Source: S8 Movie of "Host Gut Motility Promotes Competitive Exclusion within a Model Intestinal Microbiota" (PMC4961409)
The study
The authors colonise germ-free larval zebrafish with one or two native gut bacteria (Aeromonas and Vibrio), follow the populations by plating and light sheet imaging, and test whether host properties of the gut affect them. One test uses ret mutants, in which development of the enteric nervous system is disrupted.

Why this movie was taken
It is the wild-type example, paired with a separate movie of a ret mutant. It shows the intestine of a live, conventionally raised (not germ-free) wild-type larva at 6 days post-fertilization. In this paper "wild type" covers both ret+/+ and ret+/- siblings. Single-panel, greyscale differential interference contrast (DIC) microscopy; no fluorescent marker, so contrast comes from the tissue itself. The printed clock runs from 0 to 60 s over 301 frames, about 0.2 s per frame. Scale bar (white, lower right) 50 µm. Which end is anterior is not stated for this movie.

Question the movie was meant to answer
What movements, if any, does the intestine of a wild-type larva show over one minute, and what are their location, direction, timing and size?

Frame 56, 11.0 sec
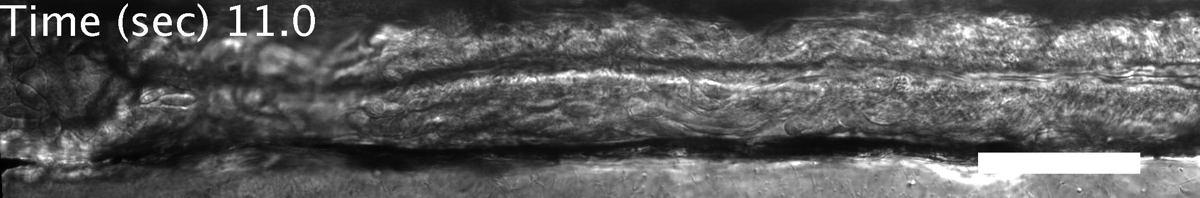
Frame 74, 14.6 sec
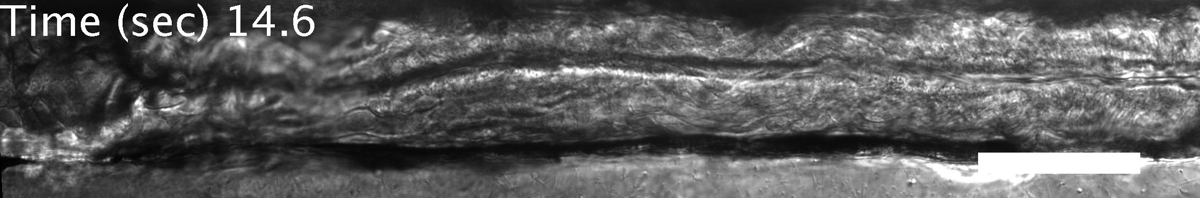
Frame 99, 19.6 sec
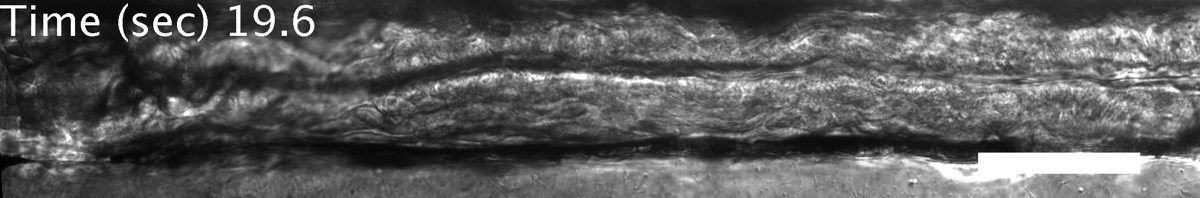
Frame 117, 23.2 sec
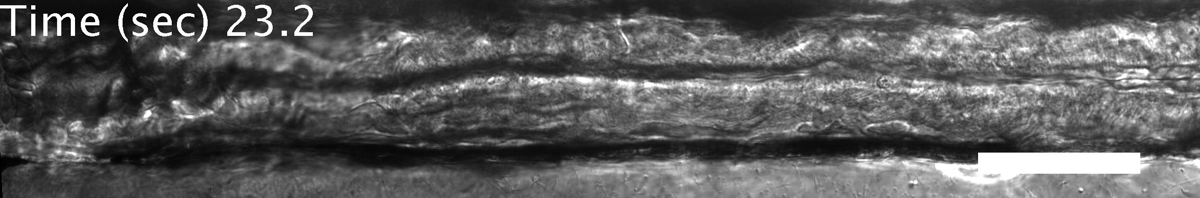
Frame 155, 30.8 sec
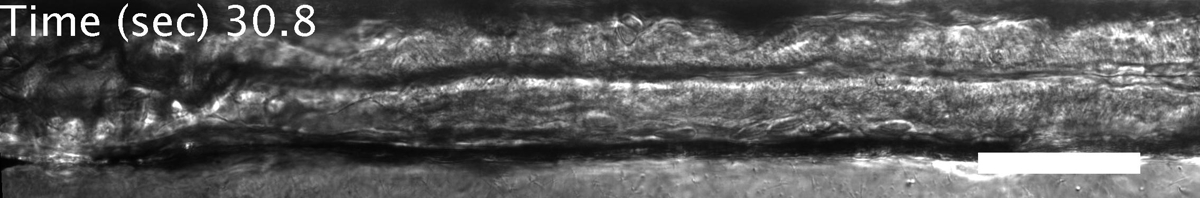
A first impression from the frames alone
Blood flow along the gut stops behind each motility wave and returns in each rest. Seen: probable erythrocytes stream at the start, stop at about 8.5-9.3 s and return from about 20 s. They stop again between about 36 and 40 s, apart from a few at the far end, and return from about 50.5 s. Ovals stand still in the wall for seconds, so some cells seem trapped rather than out of focus. Inference: the contracting or stretched wall compresses or kinks its vessels, so motility would gate local perfusion. The halt outlasts the visible front by about 10 s, which suggests tone that wall displacement alone does not show. A pause in the heartbeat or a systemic reflex is an alternative.

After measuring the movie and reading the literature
Blood in gut wall pauses with gut waves
In one living fish larva, visible red-cell flow in the gut wall stopped for about 11-17 seconds around both contraction waves filmed, with some cells seen waiting in place and moving off again; what stops them was not tested.

Three tests that the cause needs could not be run on this file: depth imaging, heart rate or an off-gut vessel, and blocked motility. The halt is seen; its mechanism is inferred.

A branch crosses the gut wall near x=620 and joins channels along the lower wall, where oval cells shaped like erythrocytes stream at the start. After correction for wall motion their passage gives a clear signal. Two waves cross the field, starting at about 4-6 and 36 s. Around 2 of 2 waves, flow stops in 6 of 6 connected regions, for about 11-17 s. It returns at 20-21 and 50-52 s upstream, and at 23-24 and 56-60 s downstream. Shorter gaps, up to 3.6 s, also occur away from waves, and the lower-left strip goes quiet again at 58 s as the movie ends.

Loss of focus is the chief artefact. The wall's appearance does change during halts, so some cells may be hidden. But six bodies followed by eye ride with the wall and then leave, near 20.3 s, 23 s and 50 s. One other streak drifts during the first halt, so stillness is not complete.

Mechanical obstruction of supply is the best reading, about 60%. For it: both halts go with waves, the second is staggered along the gut, and left-hand bodies leave about as the wall slides back. Against it: in the first wave the right wall stops almost at once (8.2-8.8 s); before the second front arrives the right wall pauses and then resumes; and in the first halt two right-hand sites are back near their starting position 6 s or more before flow returns. The reader's remark that the halt outlasts visible movement therefore stands in part. Hidden tone, vessel constriction or late resupply through the branch remain open.

A heart pause is not excluded in this movie. Distal cells moving while the branch is stopped argue against it. The ret mutant movie is only suggestive: its branch is quiet in windows I chose after viewing (3% against 33%), but the contrast shrinks to 18% against 27% with windows set by tissue motion, and the presumed trunk vessel is unresolved.

The source paper's Fig 6, S4 Fig and searched text deal with motility and bacteria, not blood. The nearest paper opened, PMC8821699, images the same waves without blood. Ten searches found no wave-by-wave report in larval zebrafish. That contraction impedes gut blood flow is background knowledge from mammals, so this is a new case of a known kind, in one fish.

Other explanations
(1) Active constriction of vessels or sustained hidden gut tone: 13%. For: halt 1 outlasts displacement at two right-hand sites. Against: no direct evidence; not separable here. (2) Vessel leaves the focal plane, as main cause: 12%. For: rest-plane match falls to about 0.6, left end blurs. Against: 6 stalled bodies in view that later leave. (3) Heart pause or systemic reflex: 12%. For: near-simultaneous right-wall stop in wave 1; no pulse readable; no off-gut vessel in S8. Against: distal cells still pass at about 42-47 s while the branch is stopped; S9 dorsal-edge activity does not drop out, but cells are not resolved there and its vessel identity is assumed. (4) Moving bodies are not erythrocytes: 3%; shape and branching channels argue for erythrocytes, no marker. Wall motion mistaken for flow: accepted for the 48-50 s burst only.

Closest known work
Nearest opened: PMC8821699 (word search), Ca2+ imaging of peristalsis in zebrafish larvae: same gut waves, no match for blood, vessel or erythrocyte. PMC4892660 (opened, passages): zebrafish myh11 mutants, gut transit and aortic blood flow measured separately, not wave by wave. PMC7859111 (opened, passages): review, enteric nervous system regulates local blood flow; no halts. Abstract openings only: PMC9507588, human bowel motility and mesenteric artery flow; PMC4401649 and PMC4689221, subintestinal vessel development. From background knowledge, not read here: strong contraction or distension impedes intramural blood flow in mammals. Left as new: cell-level stop and release around two waves in one zebrafish larva.

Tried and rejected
Heartbeat from tissue jitter and flow spectra: no convincing peak at 5 frames per s. Rest-plane match as proof of constant focus: failed. Claim that wall displacement lasts the whole halt: withdrawn, true at some sites only. S9 as a firm repeat: withdrawn; the 3% against 33% contrast used windows chosen after viewing, and motion-based windows give 18% against 27%. S9 lower branch and bottom strip: weak or contaminated. S8 off-gut control vessel: none clearly present. First tracking run crashed, rerun in a check.

